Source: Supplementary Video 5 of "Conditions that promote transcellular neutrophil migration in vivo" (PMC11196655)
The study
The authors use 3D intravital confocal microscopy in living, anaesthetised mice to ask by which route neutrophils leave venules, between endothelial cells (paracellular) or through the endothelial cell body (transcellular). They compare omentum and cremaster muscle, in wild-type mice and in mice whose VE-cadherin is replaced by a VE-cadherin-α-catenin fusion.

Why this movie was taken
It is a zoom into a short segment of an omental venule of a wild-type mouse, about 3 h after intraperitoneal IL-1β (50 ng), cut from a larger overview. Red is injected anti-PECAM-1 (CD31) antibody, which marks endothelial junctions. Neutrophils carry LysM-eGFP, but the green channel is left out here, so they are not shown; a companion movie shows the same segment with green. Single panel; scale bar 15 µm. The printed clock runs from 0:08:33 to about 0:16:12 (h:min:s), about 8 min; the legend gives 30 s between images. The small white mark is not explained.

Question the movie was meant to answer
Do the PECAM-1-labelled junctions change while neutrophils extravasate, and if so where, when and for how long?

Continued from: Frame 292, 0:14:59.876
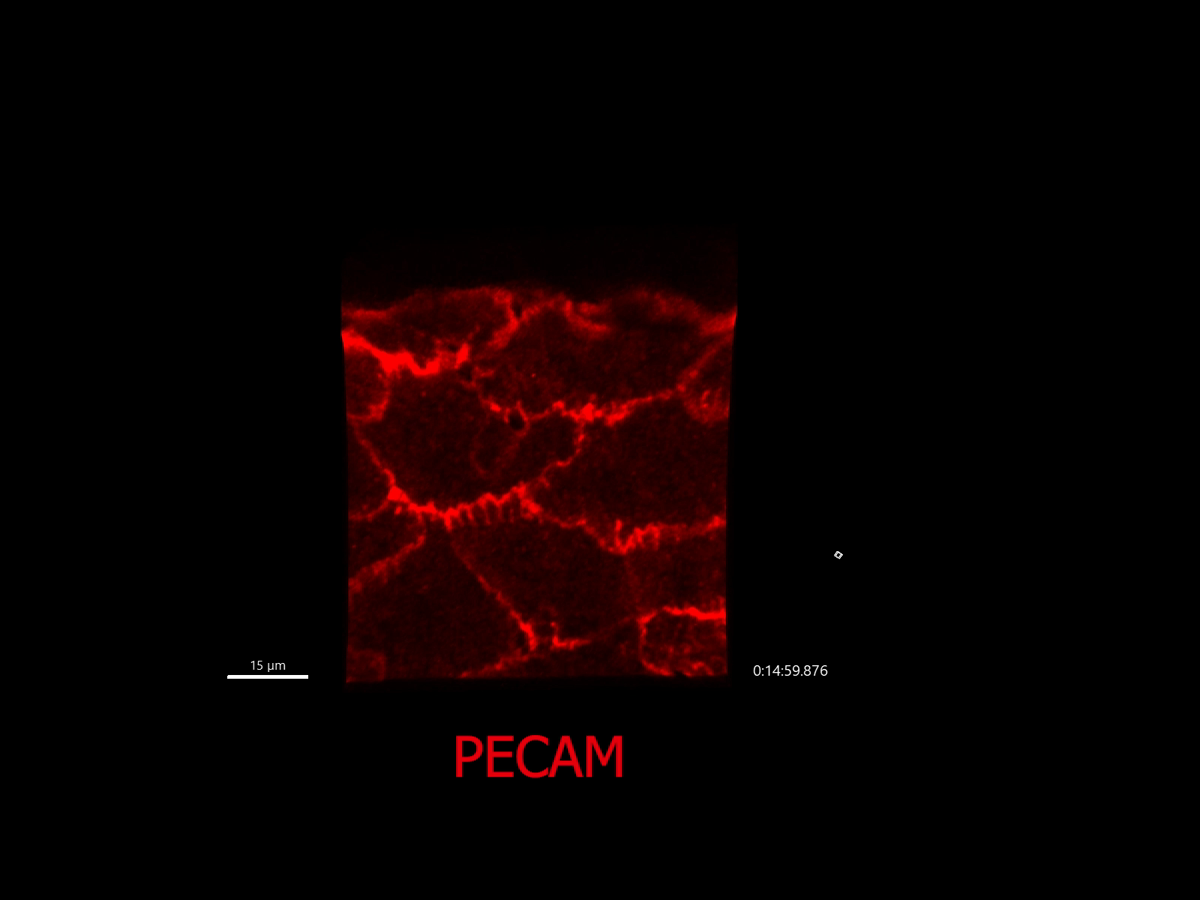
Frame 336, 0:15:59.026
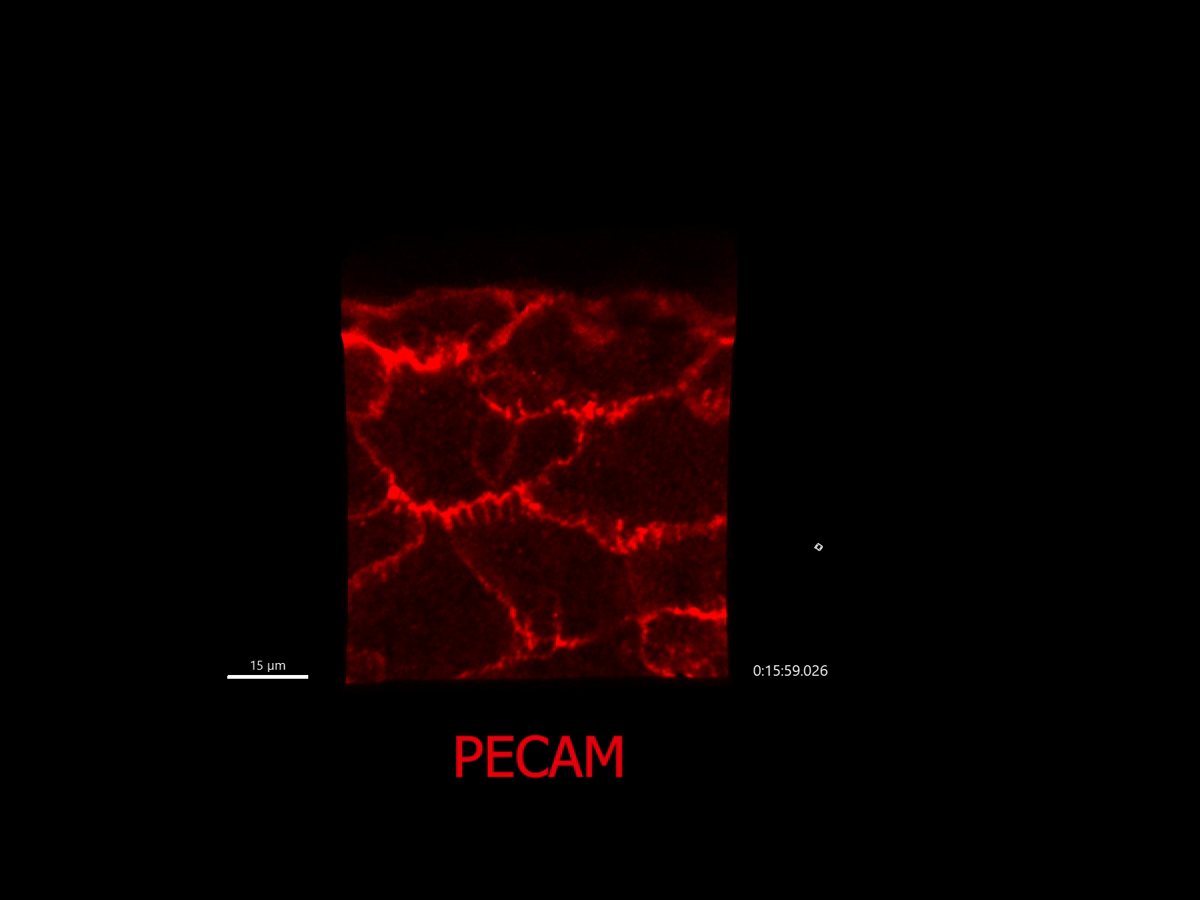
The endothelium now reseals the third pore abruptly. A dark hole up to 3 µm wide remains at 0:15:20; by 0:15:30 only two PECAM-1 ends with a narrow seam are left, and by 0:15:59 they join into a nearly continuous border. The site was disturbed for about 5 min and fully open for about 2.5 min. It had begun to narrow by 0:14:59, yet its final closure fell within one imaging interval (30 s). This fits a junction propped open by a neutrophil and contracting once the tail clears.

The faint PECAM-1 tongue outlasts the pore and now reaches the comb-like border, roughly 12 µm away. In the companion movie a neutrophil still fills this outline after the border has closed, so the cell has most likely come to lie beneath the endothelium and the tongue is membrane draped over it.

The large pore's last remnant also disappears by 0:15:30, but PECAM-1 there stays sparse, so the gap has closed without fully rebuilding its junction label. At the distant corner, the dark slit closes between 0:15:20 and 0:15:59, while the loop stretches to about 8–10 µm along the neighbouring cell. A neutrophil fills that outline in the companion movie, and its rounded part on the corner has shrunk, so this fourth crossing appears to be finishing in the same way.

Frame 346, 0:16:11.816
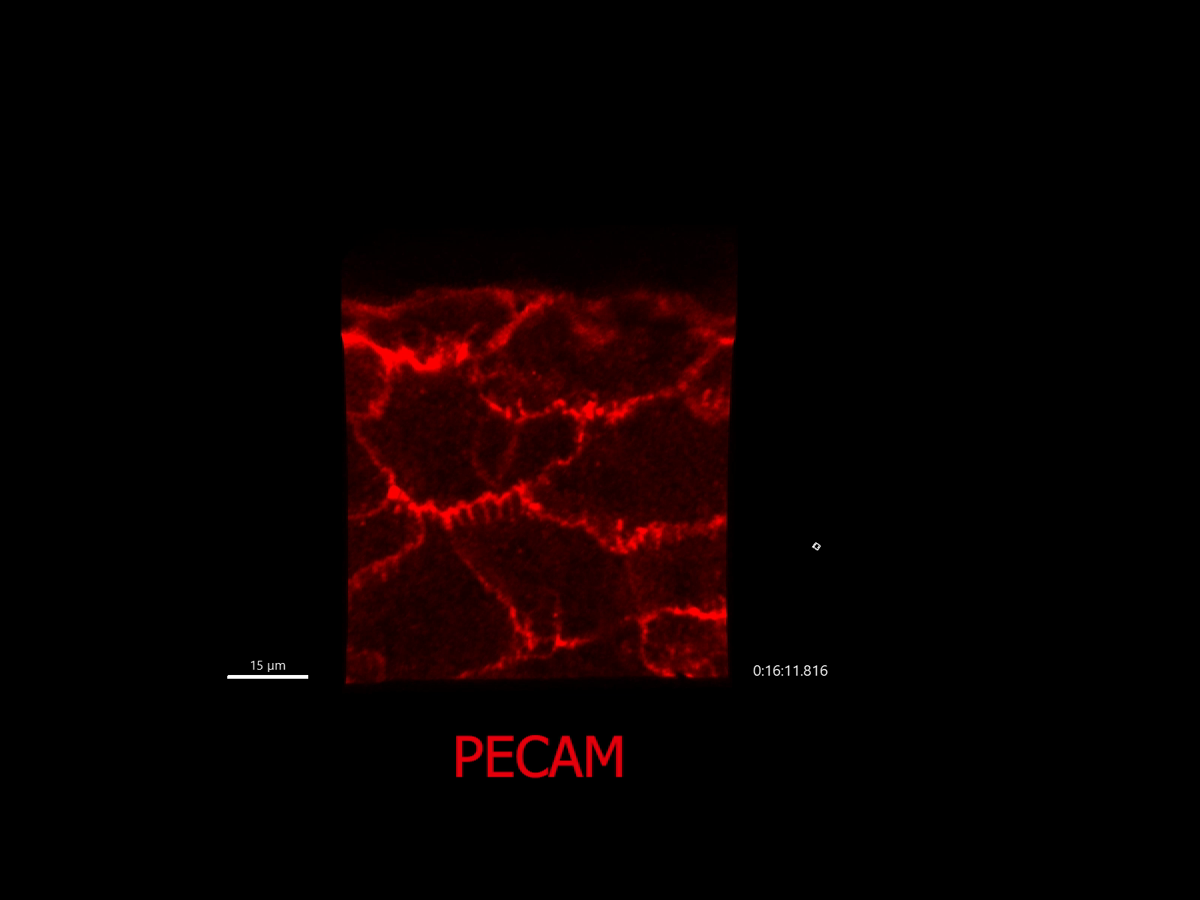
The endothelium shows no visible change over these last 13 s. With images taken every 30 s, this is the same image still on display, so it cannot independently confirm that the closures last.

The sheet ends with no open pore, either along the disturbed border or at the distant corner. PECAM-1 is nearly continuous at the third site but still sparse where the two neighbouring pores were, so the cells have come together there before the junction label has fully recovered. The faint outlines beside the third site and at the corner also remain, each filled by a neutrophil in the companion movie, so both cells probably still lie beneath the endothelium.

Overall, the junctions opened at a few points for minutes, and each opening finally shut within about one imaging interval, while most borders kept their pattern. In cultured endothelium and mouse venules, confining and closing such pores lets leukocytes out while limiting leakage (PMC4737874). The position of the pores on borders favours paracellular exit, which is how the authors mark the large and third pores in their companion movies.

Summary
Endothelial cells line this inflamed venule as a sheet joined at PECAM-1-labelled borders. A leukocyte can exit if a border parts locally and then reseals. One pore, about 3 µm wide, was already open on a border at 0:08:33, widened within a minute and stayed near 3–4 µm for over 5 min. The same border then opened further: a third gap, about 12 µm along, appeared by 0:10:34, and a second, beside the large pore, by 0:11:06. The third widened to about 4 µm between 0:12:07 and 0:12:48, as expected if a neutrophil's bulk followed its tip. From about 0:13:19, a faint PECAM-1 loop grew from this pore into one neighbour. A distant three-cell corner also bowed out, and opened a narrow fourth pore by 0:14:31. The two adjacent passages had nearly closed by 0:14:59 and the third by 0:15:30; the corner slit was gone by 0:15:59. Most other borders, including the comb-like ones, kept their pattern. Neutrophils are not shown here, but in the companion movies of the same vessel they lie at the pores and fill the PECAM-1 outlines beside the third pore and at the corner.

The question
Yes, the junctions change, at three points on one border and at one distant corner. The large pore is present at 0:08:33, shrinks from about 0:13:59 and is almost closed at 0:14:59, so its lifetime here of roughly 6–7 min is a minimum; the authors' overview shows a small gap there from about 0:05:53, which makes it about 9 min. The second lasts about 4 min (0:11:06 to 0:14:59). The third lasts about 5 min (0:10:34 to 0:15:30), with about 2.5 min at full size. The corner slit is darker than the cells for about 1 min (0:14:31 to 0:15:30), after a loop had formed there. The frame at 0:13:07 shows the three border pores, and 0:16:11 shows none. Their place on borders favours the paracellular route, and the authors' arrowheads mark the large and third pores as paracellular exits. With the companion movie, the changes at the third pore and the corner coincide with a neutrophil passing from the border to beneath a neighbouring cell. Whether the two adjacent openings served one neutrophil or several is not resolved. The curved vessel edge is unreliable because of focus.

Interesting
1. The three border pores share about 18 µm of one border, and the overview shows an earlier opening at 0:04:23 to 0:05:53 close to where the second one later formed. This could be an exit hotspot set by local chemokines, junctional membrane protrusions, weak adhesion or a gap in the pericytes beneath. In culture, such protrusions attract repeated exits, and neutrophils continue beneath the protruding cell (PMC8437435). The clustering is clear in this segment; its cause is unknown. Mapping repeated exits with VE-cadherin, CXCL1 and pericyte labels would test it.

2. The PECAM-1 tongue from the third pore is probably the outline of a neutrophil under the endothelium. It outlasts the pore, reaches roughly 12 µm into a neighbour and is filled by neutrophil signal; in the overview the outline is still there at 0:19:46, over 4 min after closure. Neutrophils are reported to stay between endothelium and basement membrane for up to 20 min (PMC8167051). I am fairly confident, but cross-sections with a basement membrane label would confirm the depth.

3. The pores stay open long but shut fast. In cultured endothelium a crossing averages 2 min, and pores about 4 by 6 µm close in step with the passing cell through RhoA-driven contraction (PMC4737874). Here the large pore lasts far longer, perhaps because several neutrophils use it or because one crosses slowly. Its PECAM-1 is sparse when it closes, yet in the overview the border is a continuous line again by about 0:17:46, so physical closure may precede rebuilding of the junction by 2–3 min. Faster imaging with tagged VE-cadherin and a plasma tracer would test recovery and leakage.

